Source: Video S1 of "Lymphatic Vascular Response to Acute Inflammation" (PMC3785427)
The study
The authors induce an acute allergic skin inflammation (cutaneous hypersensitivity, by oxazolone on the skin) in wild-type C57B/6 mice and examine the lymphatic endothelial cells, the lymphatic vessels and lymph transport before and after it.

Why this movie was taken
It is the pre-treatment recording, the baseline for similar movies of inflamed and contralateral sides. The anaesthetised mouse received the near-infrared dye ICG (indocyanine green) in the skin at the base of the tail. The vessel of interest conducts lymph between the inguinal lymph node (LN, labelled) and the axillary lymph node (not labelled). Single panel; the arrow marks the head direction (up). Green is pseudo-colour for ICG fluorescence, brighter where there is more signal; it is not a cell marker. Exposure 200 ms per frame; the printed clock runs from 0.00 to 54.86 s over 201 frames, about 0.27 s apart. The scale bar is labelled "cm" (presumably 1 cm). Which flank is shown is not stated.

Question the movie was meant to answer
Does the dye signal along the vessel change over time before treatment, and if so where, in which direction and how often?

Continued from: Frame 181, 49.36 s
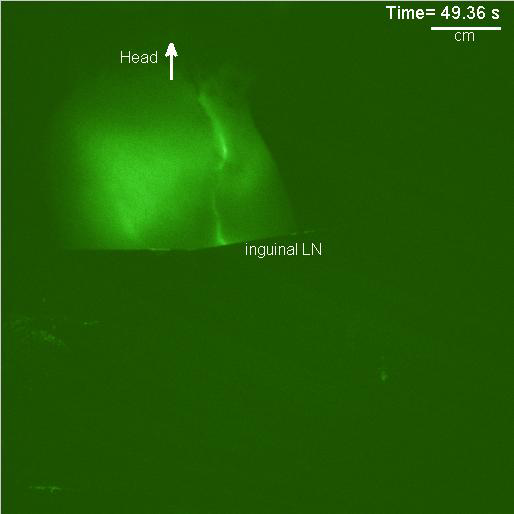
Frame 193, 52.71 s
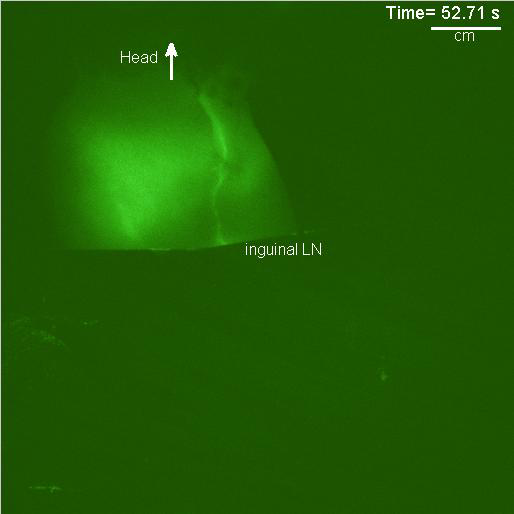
The lymphatic's nodal segment makes its ninth headward stroke. After filling through about 50.7 s, dyed lymph dims beside the inguinal node from about 51.0 to 51.6 s as the column brightens toward and then past the bend. By 52.71 s a thin, slightly beaded thread reaches the junction. A squeeze spreading from the node explains this order. It begins before the breath at 51.92 s and outlasts it, so breathing neither started nor mimicked it. This stroke follows the eighth by just under 7 s, so the rhythm holds near 9 per minute; the average since the first emptying is between 9 and 10.

The headward segment finishes emptying first. Its brightest lymph sits briefly at the tailward tip near 49.9 to 50.2 s, and that tip then loses more than a third of its signal by 51.3 s while the stretch beyond recovers slightly. As after the spots near 16 and 23 s, the remaining lymph probably shifts headward as the muscle beyond relaxes, leaving the tip clear. The new lymph has not yet visibly crossed the junction.

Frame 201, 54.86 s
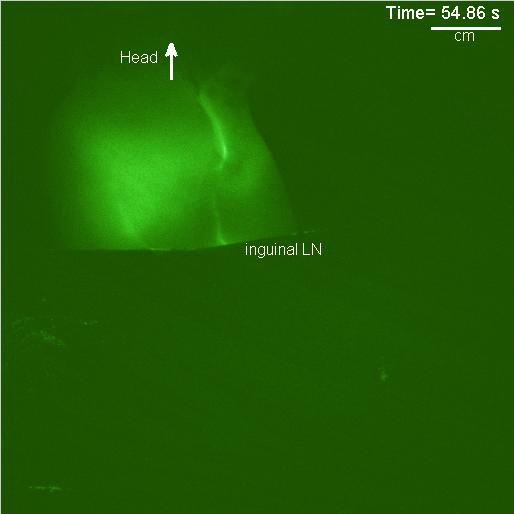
The lymphatic completes its ninth delivery and starts to refill. At 52.96 s dyed lymph is brightest between bend and junction; by 53.49 s that stretch has faded to a junction remnant, while the tailward end of the headward segment brightens, then sharpens into a core by 54.86 s. The lag from nodal dimming is again about 2 s, consistent with a squeeze sweeping headward and a one-way valve holding what it passes. The blur at 53.76 s is probably a breath; the transfer begins before it and persists afterward. Beside the node, lymph brightens from about 54.05 s, probably as relaxing muscle readmits it.

The baseline answer is therefore yes: lymph moves in pulses from the inguinal node headward, roughly 9 to 10 times a minute. The headward segment pulses too: it loses lymph before nearly every new delivery, and packets can be followed to or toward its headward end near 6, 21, 36 and 43 s. Valves, muscle and arrival at the axillary node remain unseen.

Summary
This flank collecting lymphatic carries ICG-labelled lymph in pulses from the inguinal node toward the head. From other work, such vessels fill during muscle relaxation, then squeeze lymph through one-way valves. Here the nodal segment fills over several seconds, then dims as a thread of lymph lights up the middle stretch. About 2 s later that stretch drains and the tailward end of the headward segment brightens.

Nine nodal emptyings are seen, half complete near 1, 6.3, 11.1, 17.1, 23.7, 30.9, 37.8, 44.5 and 51.4 s. One transfer stalled: lymph from the second stroke stayed in the middle from about 7 s and crossed the junction with the third, near 11.5 s.

The headward segment is a pump too. It empties, at least partly, before nearly every new delivery, and in four cycles (about 5.5 to 7, 20 to 21.6, 34.7 to 37 and 42.3 to 43.5 s) a packet moves headward along it.

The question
Yes: before treatment, the ICG signal changes repeatedly along the whole visible vessel, beside the inguinal node, in the middle stretch and in the headward segment. Lymph moves headward, with fronts of about 3 to 4 mm/s if the bar is 1 cm, and no bright packet moves tailward. The later rate is near 9 per minute; the whole-movie average is between 9 and 10. Mouse popliteal collectors imaged with near-infrared dye also contract about 9 times a minute at rest (PMC3979858).

The movie answers where, in which direction and how often clearly. It does not resolve muscle, valves or arrival at the axillary node, and one mouse cannot define the normal range.

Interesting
1. The rhythm slows from intervals of about 5 to 6 s to a steady 6.5 to 7 s. Falling inflow, deepening anaesthesia or fading pressure from the injection could reduce muscle stretch; lymphatics are known to beat faster as they fill (PMC13719163). Confidence is moderate for the slowing, low for the cause. Longer recordings at several injection volumes and anaesthetic depths would test it.

2. The headward segment empties in two ways: from its tailward side headward, as a packet, or middle-first, with dimming that spreads tailward (from about 13.6, 30 and 48.5 s). Contraction may start at different sites; waves in both directions are known in other collectors (PMC12148206). A compact tailward spot lasted about 2 s in two cycles, then its lymph moved headward. Confidence is moderate for the pattern, low for the cause. Muscle calcium imaging with diameter measurements would test it.

3. A remnant of lymph repeatedly stays just tailward of the junction (26.54, 32.69, 46.92 and 54.86 s), often with a short side spur. It could mark incomplete ejection, a valve, a small leak backward or a side branch. Confidence is high that it recurs, low about why. Intravital microscopy of labelled valve leaflets, with particle tracking, would distinguish these.

